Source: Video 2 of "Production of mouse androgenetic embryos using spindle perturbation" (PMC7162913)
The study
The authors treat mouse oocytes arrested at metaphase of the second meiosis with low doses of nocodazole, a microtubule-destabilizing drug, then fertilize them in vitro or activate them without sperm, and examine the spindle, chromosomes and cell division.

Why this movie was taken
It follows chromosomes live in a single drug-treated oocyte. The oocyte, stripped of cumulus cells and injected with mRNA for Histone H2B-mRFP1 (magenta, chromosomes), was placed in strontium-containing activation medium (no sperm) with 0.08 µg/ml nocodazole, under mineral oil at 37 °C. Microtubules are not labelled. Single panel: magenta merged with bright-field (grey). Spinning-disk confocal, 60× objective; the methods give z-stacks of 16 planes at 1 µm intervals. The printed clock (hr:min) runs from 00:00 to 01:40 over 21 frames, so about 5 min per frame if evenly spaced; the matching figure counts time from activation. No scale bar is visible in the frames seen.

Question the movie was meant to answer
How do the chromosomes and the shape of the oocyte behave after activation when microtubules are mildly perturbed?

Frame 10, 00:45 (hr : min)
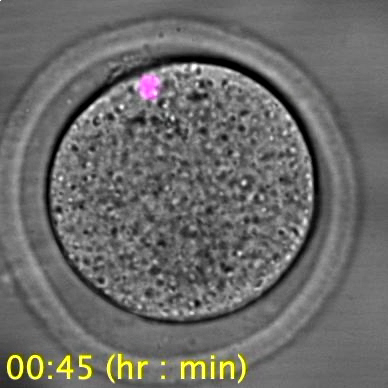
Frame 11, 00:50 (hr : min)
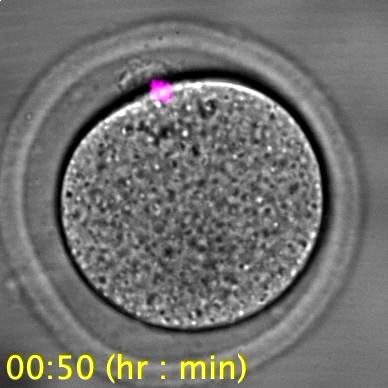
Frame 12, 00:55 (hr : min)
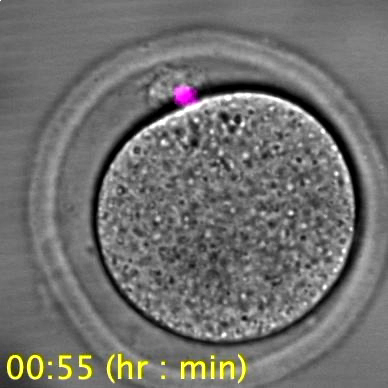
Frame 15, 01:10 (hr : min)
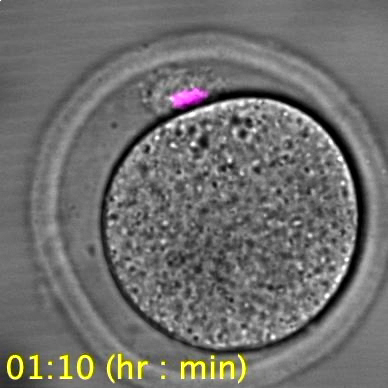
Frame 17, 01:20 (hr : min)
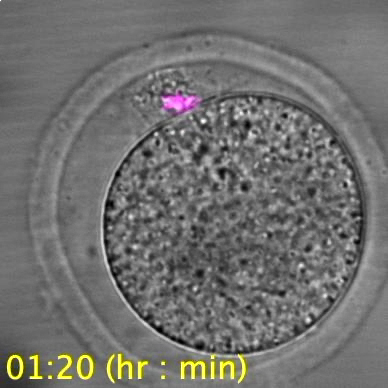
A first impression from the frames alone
The only visible chromosome set leaves the egg body undivided, leaving no labelled chromatin inside. Seen: one H2B-mRFP1 mass lies inside the margin at 00:45, straddles it at 00:50, and stays beyond it from 00:55 to 01:40; no second set appears in the egg. Known: meiosis II normally keeps one sister set and discards the other. Inference: a weakened spindle no longer holds one set back while the chromatin-polarised cortex still extrudes, so the egg may remove its own genome. This is probably close to the study's main result. It matters because it separates cortical extrusion from segregation. The crossing coincides with a focus jump, so its exact moment is uncertain.

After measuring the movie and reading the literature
Drug-treated egg pushes out its undivided chromosomes
In this one mouse egg, activated in a little nocodazole, the chromosomes stay as a single visible mass that ends up outside the egg body, as the paper itself reports.

What this movie cannot test comes first: it has no membrane or microtubule label, the methods give only 16 planes at 1 um, and it ends at 01:40. Closure of the bud, loss of every last chromatid and the cause are therefore not shown by it.

What is seen is clear. In normal second meiosis the sister chromatids separate; one set leaves in the second polar body and one stays. In this single oocyte there is one chromatin mass in 21 of 21 frames. It lies inside the egg in the ten frames before 00:50, near the margin from 00:50 to 01:10, and 85-99% outside in the six frames from 01:15. The reader's 00:55 is too exact: the fit then puts only 20% outside, while the egg rotates and drifts, the focus shifts and a dark halo covers the neck.

The empty egg is a limited negative. Planted copies of the mass were found at 30% brightness in 5 of 5 frames, but at 20% in only 1 of 5. A sister set in the imaged depth would show; a stray chromatid might not. The unchanged signal sum is no help, because control daughters regain the full sum after splitting.

The companion movies agree. Three of three other drug-exposed oocytes keep one mass that ends outside the egg; none of three controls does. In the control with a whole egg outline, one set ends outside and one inside. The outline fit misbehaves early in Video 6, calling the mass outside from the start, so only its later frames count. Video 6 also shows anillin between the mass and the egg.

The idea that extrusion goes on without segregation is thus supported, mainly by these movies and the paper's fixed cells. The paper states it for this movie, prints this oocyte in Fig. 3a and draws it in Fig. 4. After fertilization 44 of 66 zygotes lacked a maternal pronucleus at this dose, so loss is frequent, not universal. Earlier work had shown that the mouse cortical protrusion survives nocodazole, and worm klp-18 oocytes extrude chromosomes without segregation.

One caution: granules lie outside the egg by frames 8-10, before the chromosomes cross. They enlarge up to frame 12, so they may be an old polar body turning into view or the new bud growing.

Verdict: confirmed, supported, and already the source paper's main claim.

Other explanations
Projection or rotation (mass still under egg cortex at another depth): open for frames 11-15; unlikely from frame 16 (85-99% outside a sharp outline, 6 of 6 frames) and because 3 of 3 other drug oocytes do the same in fluorescence. About 5%; needs a membrane label.
Stray chromatids kept inside, below threshold or outside the 16 planes: about 15%. A whole second set inside: about 3%. Paper's 9 of 66 Multi-mPN shows incomplete expulsion occurs under the treatment.
Granular material is an old first polar body instead of the new bud: faint granules are outside the egg by frames 8-10, before the mass crosses, but they enlarge from frame 8 to 12, as a growing bud or one rotating into view would. About 35%, inference; the mass would still be outside.
Later reabsorption: not testable after 01:40.

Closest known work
PMC7162913 (opened, full): the source; same oocyte, same claim, same model. Nothing is left as new.
PMC3179692 (opened, passages): mouse MII eggs; nocodazole had no effect on chromosome-induced cortical protrusion, called independent of the spindle. Differs: 10 uM is the dose given for bead experiments; the passages read do not show release of all chromosomes.
PMC7571700 (opened, passages): C. elegans klp-18 oocytes extrude chromosomes without spindle bipolarity or segregation. Differs: worm, genetic lesion, meiosis I.
PMC3953396 (opened, passages): demecolcine gives pig oocytes a protrusion with condensed maternal chromosomes, which is then removed. It cites demecolcine- and nocodazole-induced enucleation in mouse and goat (Costa-Borges 2011, not opened).

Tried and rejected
Second magenta object in the frame: 0 of 21 frames, with planted positive controls. Phase halo as a false edge: rejected for frames 16-21 only. Repeated frames: all consecutive pairs differ by 10-33 grey levels. Signal sum as a test of splitting: dropped, since control daughters regain the sum. The first detector failed in Video 1 left (the magenta haze made the egg one object); a check, with green subtracted, separates two masses in 6 of 7 frames, after one in the first. The outline fit is unreliable in cropped views: in Video 6 it puts the mass outside already in frames 1-5, inside again at frame 6, so only its later frames (from 9), backed by the images, are used; Video 1 right dips to -11 px before leaving at frame 6.

